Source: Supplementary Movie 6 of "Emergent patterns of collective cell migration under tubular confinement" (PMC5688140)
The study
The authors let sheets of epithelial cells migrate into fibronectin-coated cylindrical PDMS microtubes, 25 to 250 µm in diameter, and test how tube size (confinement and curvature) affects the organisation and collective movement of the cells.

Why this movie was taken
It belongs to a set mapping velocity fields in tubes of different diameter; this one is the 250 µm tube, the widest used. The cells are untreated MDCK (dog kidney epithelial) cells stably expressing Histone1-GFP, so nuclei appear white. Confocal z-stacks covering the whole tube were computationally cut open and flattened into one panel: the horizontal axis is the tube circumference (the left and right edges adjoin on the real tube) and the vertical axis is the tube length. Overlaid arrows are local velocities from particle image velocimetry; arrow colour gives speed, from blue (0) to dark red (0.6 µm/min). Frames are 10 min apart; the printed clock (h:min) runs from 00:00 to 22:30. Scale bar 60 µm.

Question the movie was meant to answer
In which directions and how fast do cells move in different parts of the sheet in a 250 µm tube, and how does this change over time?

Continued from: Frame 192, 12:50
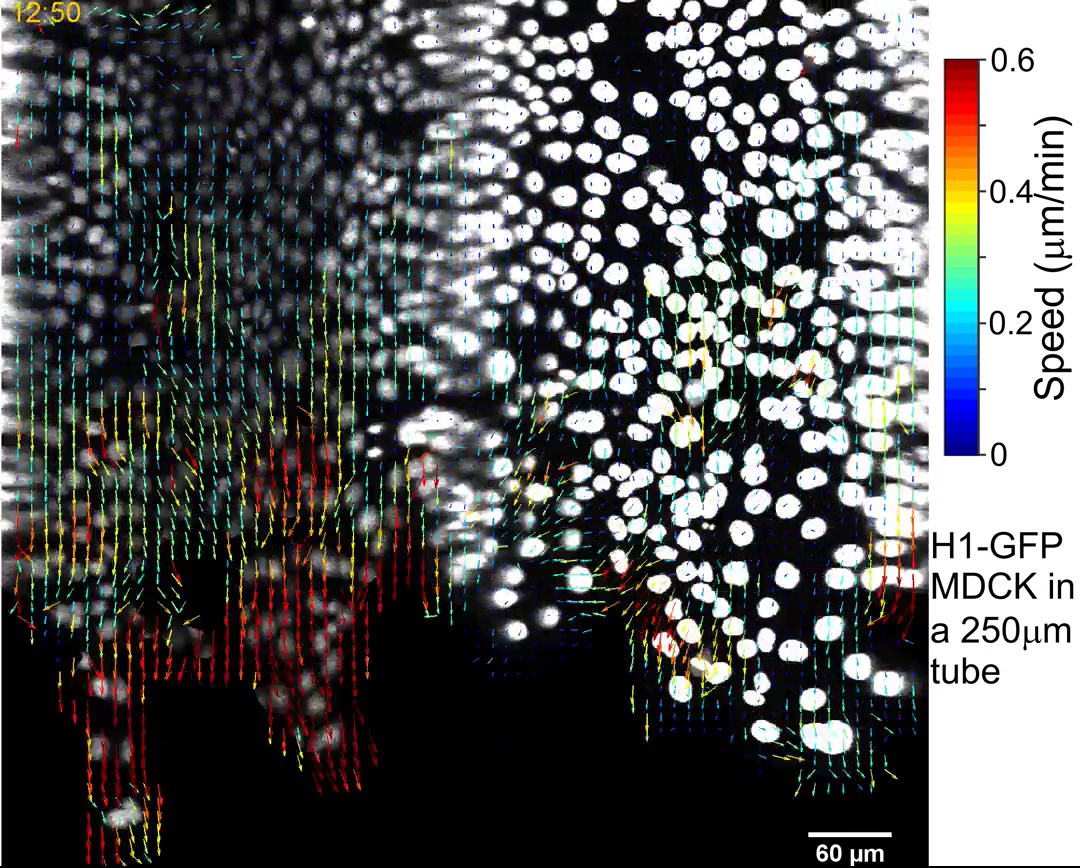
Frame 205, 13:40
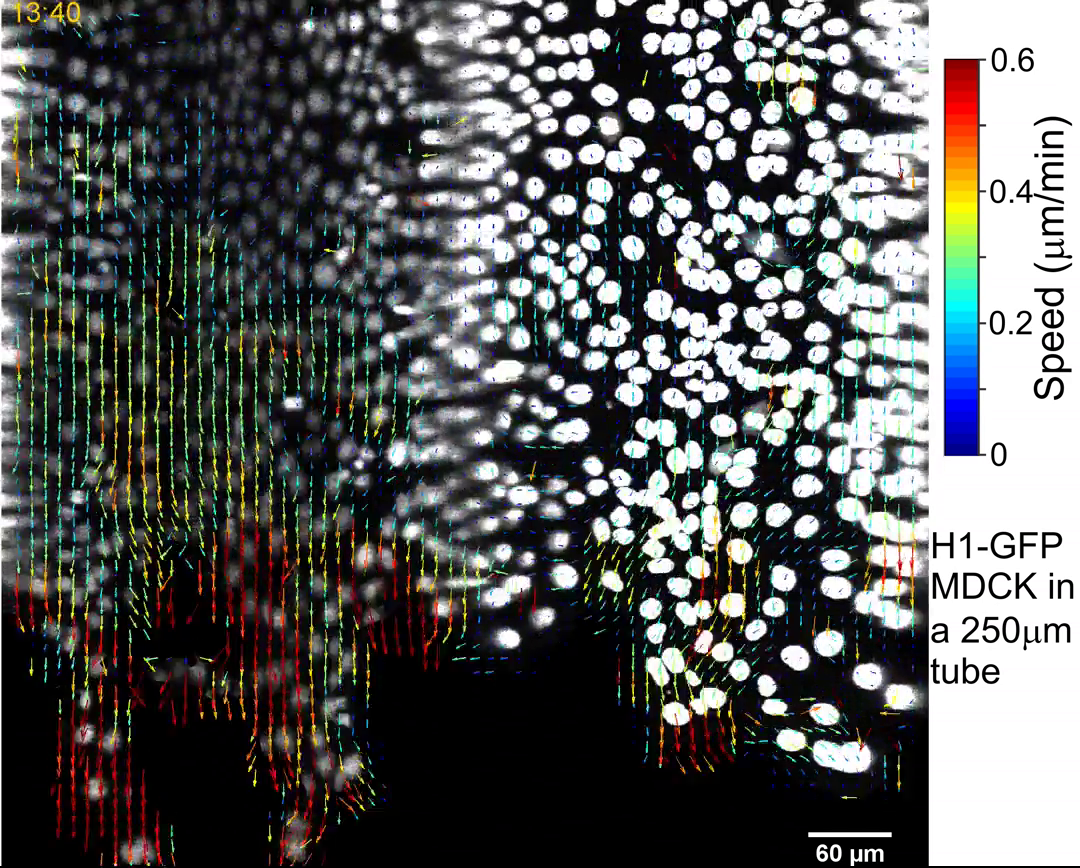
The bay side is recruiting deeper cells, while leadership at its front changes. Aligned flow at about 0.3–0.4 µm/min now fills many rows more than 200 µm behind the edge, probably because junctional tension polarises successive rows. The bay stream's former tip nuclei slow to about 0.4 µm/min, and a nucleus appears well ahead of them whose origin I cannot trace. The finger holds about 0.55 µm/min, its followers still catching up. The bridge between the two moves down the tube as a thin strand, but the pocket behind it enlarges, so the rejoining is only partial. Cells on the stream's lobe-facing side speed up, whereas nuclei nearest the lobe barely move.

In the lobe, the flank's edge eases by 13:10, then a column of followers surges by 13:20 and fast motion reaches the edge by 13:30–13:40. Stretch evidently draws followers in, and their arrival may release the edge. Tip cells drift toward the seam, and deeper flow fades, so the backward wave was transient.

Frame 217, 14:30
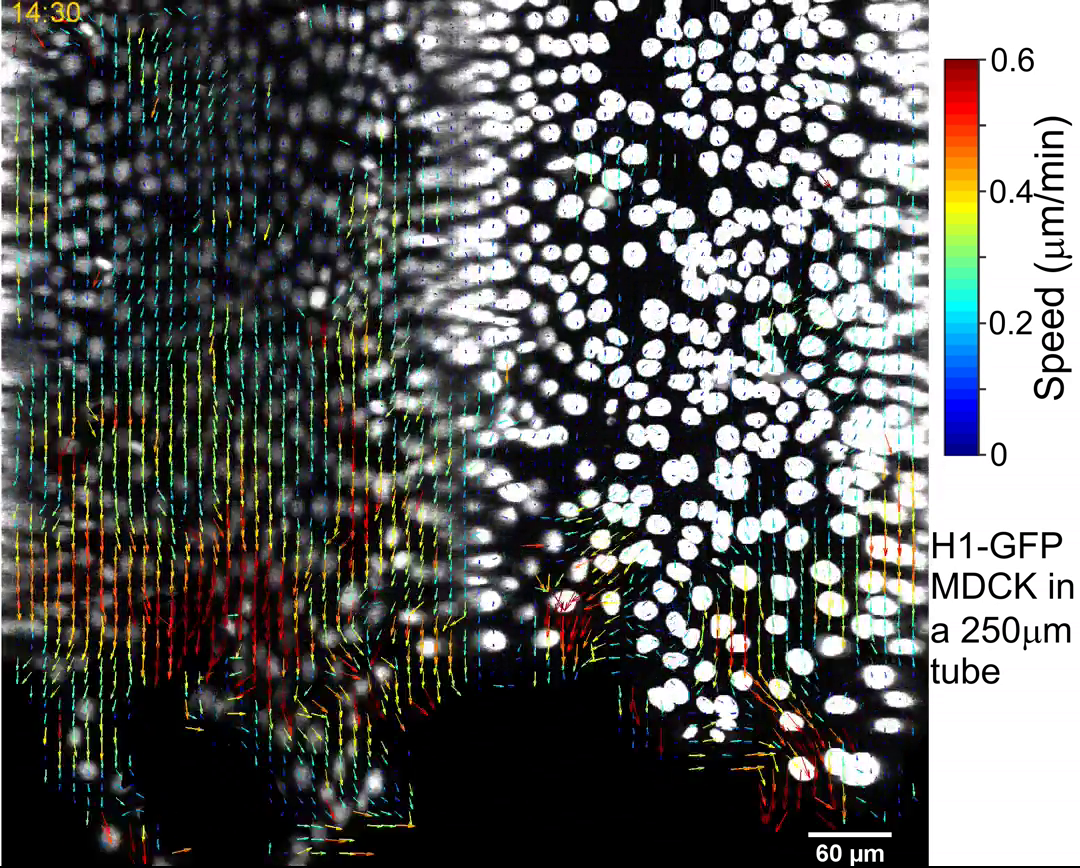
The sheet is filling in behind its leaders. On the bay side, the fastest migration shifts from the tips to their followers: cells behind the nucleus-poor pocket run down the tube at about 0.6 µm/min and largely fill it by 14:20–14:30. The strand ahead of it lets go of the finger at about 14:10 and stays with the stream, so the bridge fails while the space behind is filled. The followers' mainly axial flow suggests crawling into low-resistance space rather than purse-string closure. The visible finger and stream cells stay fast until about 14:10, then slow to roughly 0.3–0.5 µm/min. Their foremost nuclei have left the imaged length, so total unevenness can no longer be measured. Aligned flow persists far behind the edge and continues across the seam into the lobe's side, so coupling now spans that boundary.

In the lobe, a file of flank cells moves obliquely toward the bay from about 14:00, filling the corner where nuclei had barely moved. The front cluster beside it bursts, then nearly stops; one of its nuclei turns hazy at 14:10 and gives way to two small ones by 14:30, probably a division. Tip cells quicken from 14:20 and veer toward the seam. Edge cells are thus probably polarising toward local open space, pulling the lobe two ways while its interior stays slow.

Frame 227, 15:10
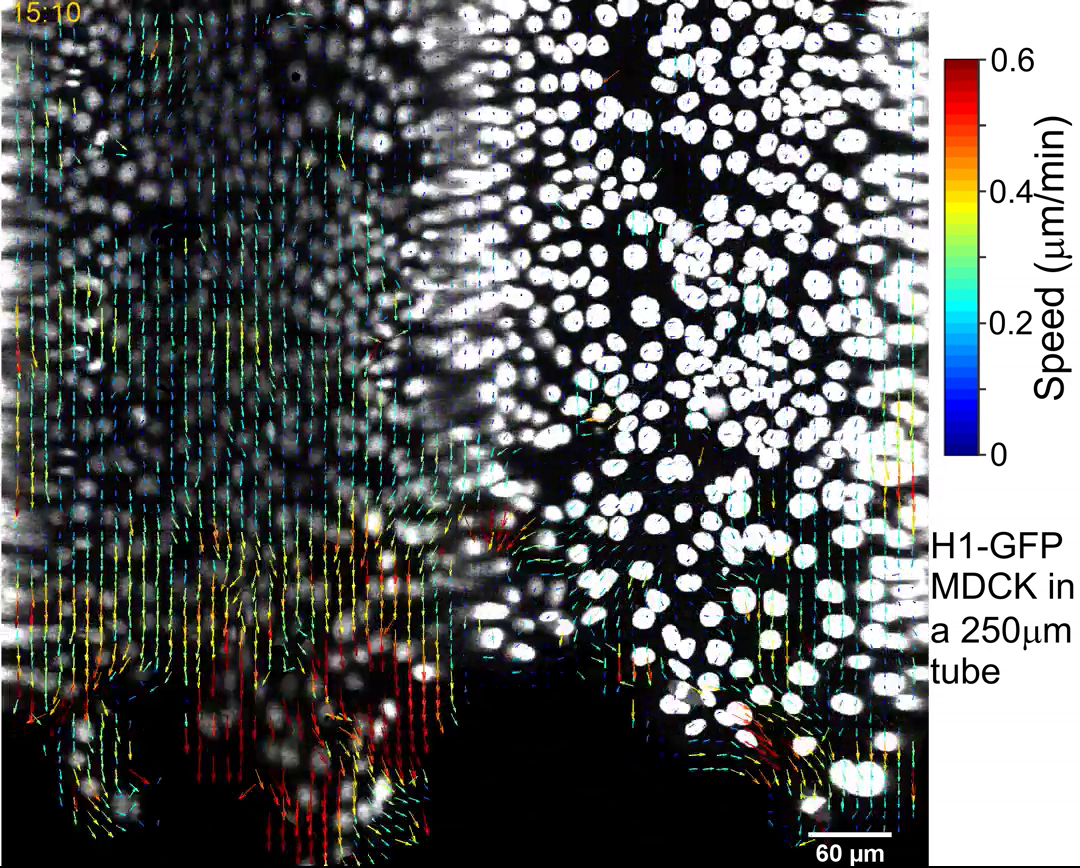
The bay's rush of followers has now reached the stream's front. The zone above 0.6 µm/min shifts from cells behind the former pocket toward the stream's lobe-facing side at 14:50, then to its edge by 15:00–15:10. Cells deeper in the bay ease to about 0.2–0.3 µm/min but stay aligned. Crowded followers are probably crawling into space vacated by the leaders and restoring the front's speed. A bare cleft still separates the stream from the slower finger, whose cells veer toward it.

In the lobe, flank cells keep moving obliquely into the bay-side corner until about 15:00, leaving more nuclei there before they slow. At the tip, the pair gains only about 8 µm, while a neighbouring nucleus travels about 27 µm and passes it. By 15:00–15:10 that new front nucleus has become compact inside a haze, so the cell is probably rounding up for mitosis and may not be actively leading. The small-nucleus cluster beside them barely moves; fast arrows reach it only at 15:10. Cells there probably remain held by junctions pulling in different directions, while the interior stays slow.

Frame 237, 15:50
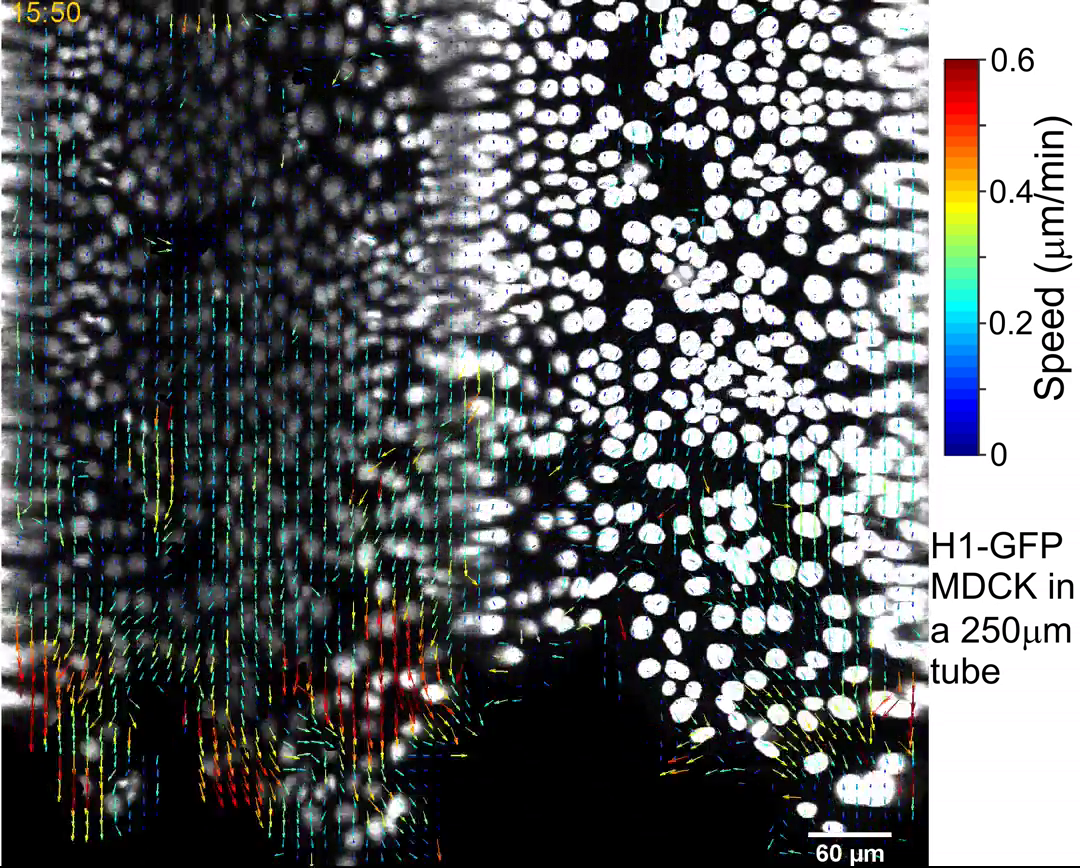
The bay stream's surge is breaking up. Its broad zone above 0.6 µm/min peaks around 15:20–15:30, then shrinks by 15:50 to two patches: followers on the lobe-facing side and cells beside the finger cleft. Front cells between them slow and lose alignment, perhaps because they have spent their persistence or are pulled from both sides. Deeper bay flow weakens to about 0.2 µm/min but stays axial. The finger's followers speed up again across the seam, while the cleft remains open.

In the lobe, the frontmost cell divides: by 15:20 its compact nucleus is replaced by two small ones at the leading edge, and both drift slowly forward, so dividing did not cost it the front position. Followers several rows back move down the tube at about 0.3–0.45 µm/min at 15:30, then ease, while the tip nuclei gain only about 10–15 µm. Edge cells beside the tip first veer toward the seam; by 15:50 some turn toward the bay, so their polarity is still unsettled. Bay-side corner cells barely advance. At 15:20–15:30 one follower shows a compact nucleus in a faint haze, probably a second mitosis, so division is adding cells at and near this edge.

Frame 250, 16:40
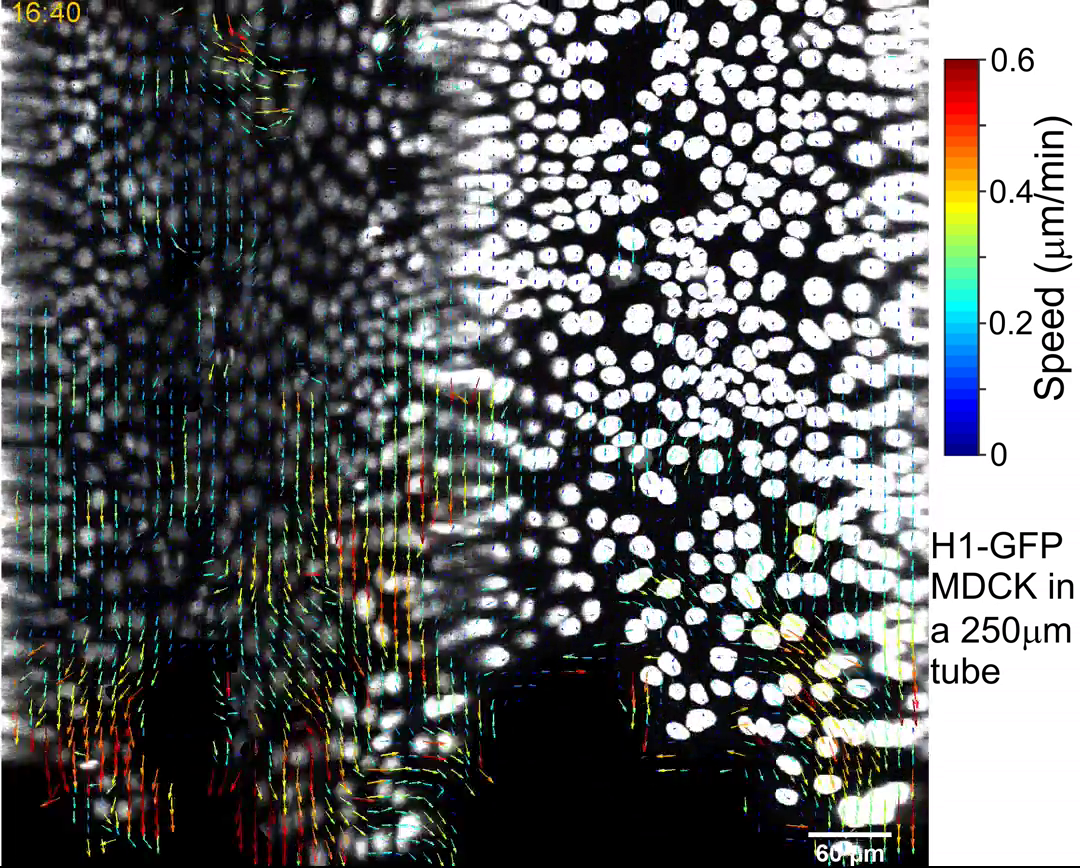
The bay stream's surge has not died: it re-forms and spreads backward. Its two fast patches rejoin by about 16:10 as followers on the lobe-facing side run down the tube at 0.6 µm/min or more. By 16:30–16:40 rapid flow reaches cells roughly 70–100 µm farther back, probably because advancing rows stretch their junctions with the rows behind and polarise them. Near the front, lobe-facing cells veer around the circumference while those beside the cleft keep heading down the tube. The finger also quickens, but the cleft persists.

In the lobe, oblique flow toward the seam starts near the edge around 16:10 and recruits successive followers to about 0.4–0.5 µm/min, another rearward relay. Bay-facing edge cells scarcely advance, so the lobe is still pulled apart in direction; its deep interior remains slow. Near its edge, a compact nucleus in haze gives way to two small adjacent nuclei by 16:10, supporting division there. This adds cells locally, but nothing here ties it to the direction or timing of the flow.

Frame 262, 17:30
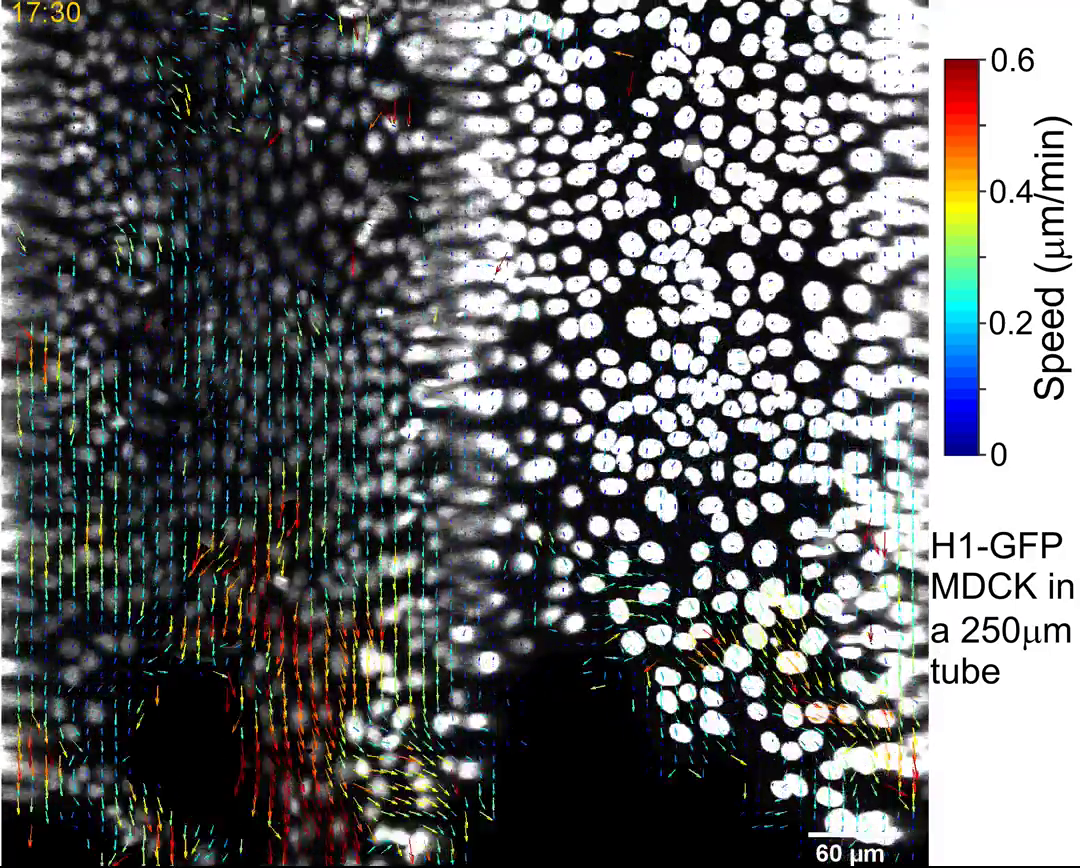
The finger and bay stream appear to be rejoining ahead of their cleft, turning it into a rounded, enclosed pocket. By 17:30 dim nuclei bridge its far end. Its margin cells run mainly down the tube, so converging cells probably enclose it by crawling, though depth blur hides how they met. Finger cells slow after about 17:10 to mostly 0.2–0.3 µm/min.

In the bay stream, the rearward relay continues: around 17:10, flow near 0.4 µm/min reaches roughly 150 µm farther back. Deeper rows then ease but stay aligned, while motion above 0.6 µm/min concentrates beside the pocket. Lobe-facing stream cells veer around the circumference, probably toward open wall.

The lobe's seamward flow peaks near the front at 17:00–17:10, then recruits cells farther back and toward its bay-facing flank by 17:20. Flank edge cells gain only about 10 µm, probably because followers' seamward pull opposes their spreading. The interior stays slow; one hazy nucleus there gives way to two small, paired nuclei by 17:10, probably another division.

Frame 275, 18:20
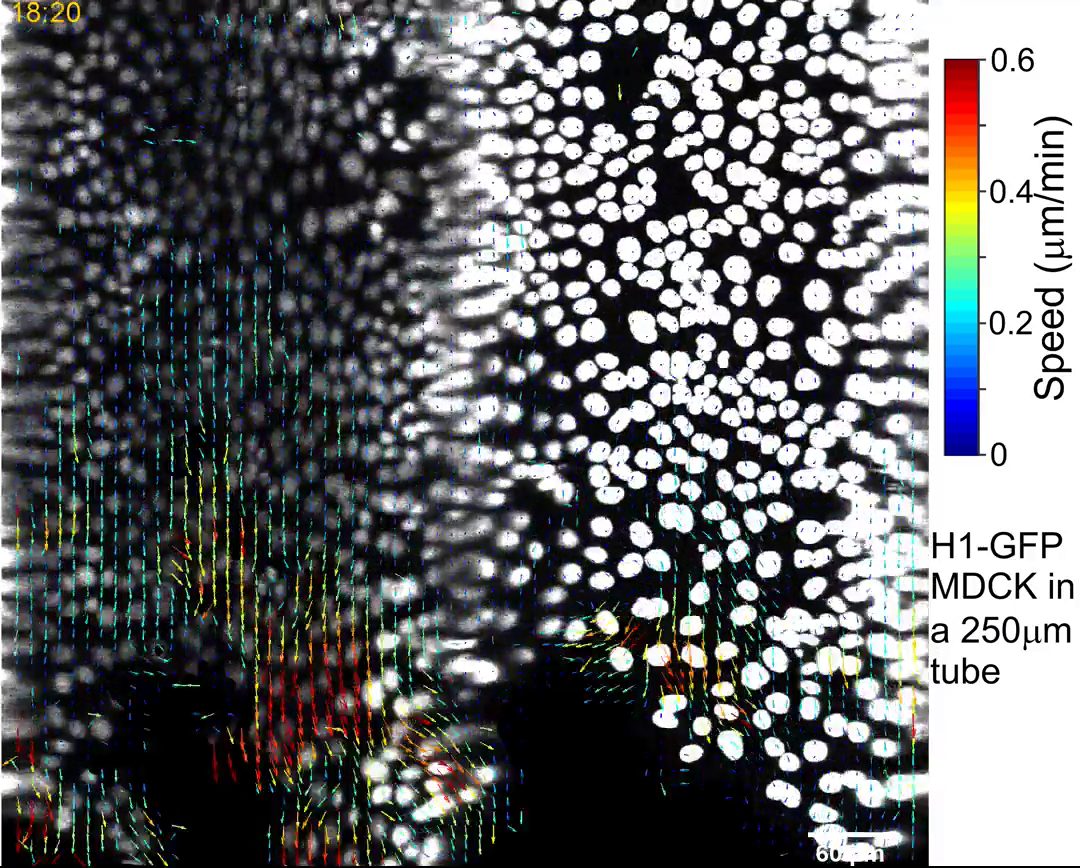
The lobe's cells stop pulling one way and split again. The seamward pulse peaks among followers at 17:40, then involves flank edge cells as oblique flow by 17:50–18:00. By 18:10 corner cells surge toward the bay at up to about 0.6 µm/min, and at 18:20 neighbouring flank cells quicken down the tube as the seamward flow fades. Released from that pull, corner cells have probably repolarised toward open wall. Hazy and bar-like nuclei among the followers at 17:50–18:00 give way to small, crowded ones, so divisions probably continue there; the deep interior stays slow.

The bay stream holds a broad fast zone until about 18:10, which then contracts, although aligned flow behind persists. Its lobe-facing cells still veer around the circumference, so both sides now crawl into the bare wall between them.

The pocket I called enclosed is open again at its far end by 18:20, so that closure was transient or misread through depth blur. Faint nuclei now enter its head, suggesting filling from behind.

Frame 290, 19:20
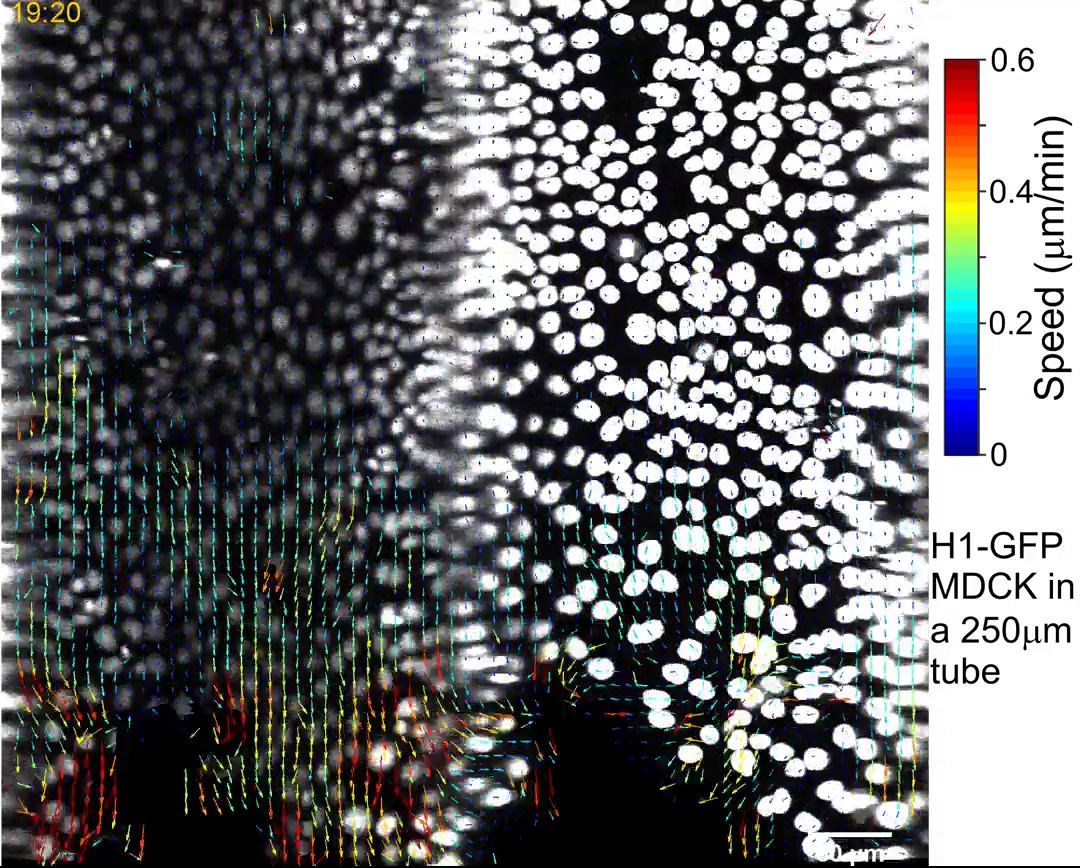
The sheet is filling its remaining gaps from the bay side, while the lobe stalls at its edge. Cells at the pocket's head advance roughly 40 µm down the tube, supporting filling from behind, and finger cells along its margin run at about 0.6 µm/min from 18:40, dipping only briefly at 19:00. The bay stream's fast zone moves toward its front and breaks up. Flow far behind weakens, so the rearward relay has faded there. Lobe-facing cells spread some 25 µm around the circumference, narrowing the bare wall.

In the lobe, the corner surge peaks at 18:30–18:40, reaches followers at 18:50, then dies. A crowded group nearer the tip then speeds up, while flank edge nuclei gain under about 10 µm. Followers are evidently packing behind an edge that has not extended; its cells only turn toward the bay at 19:20. Bar-like and hazy nuclei suggest further divisions. Small bright fragments persisting among seam-side followers from 18:50 are probably an apoptotic nucleus. The deep interior stays slow.

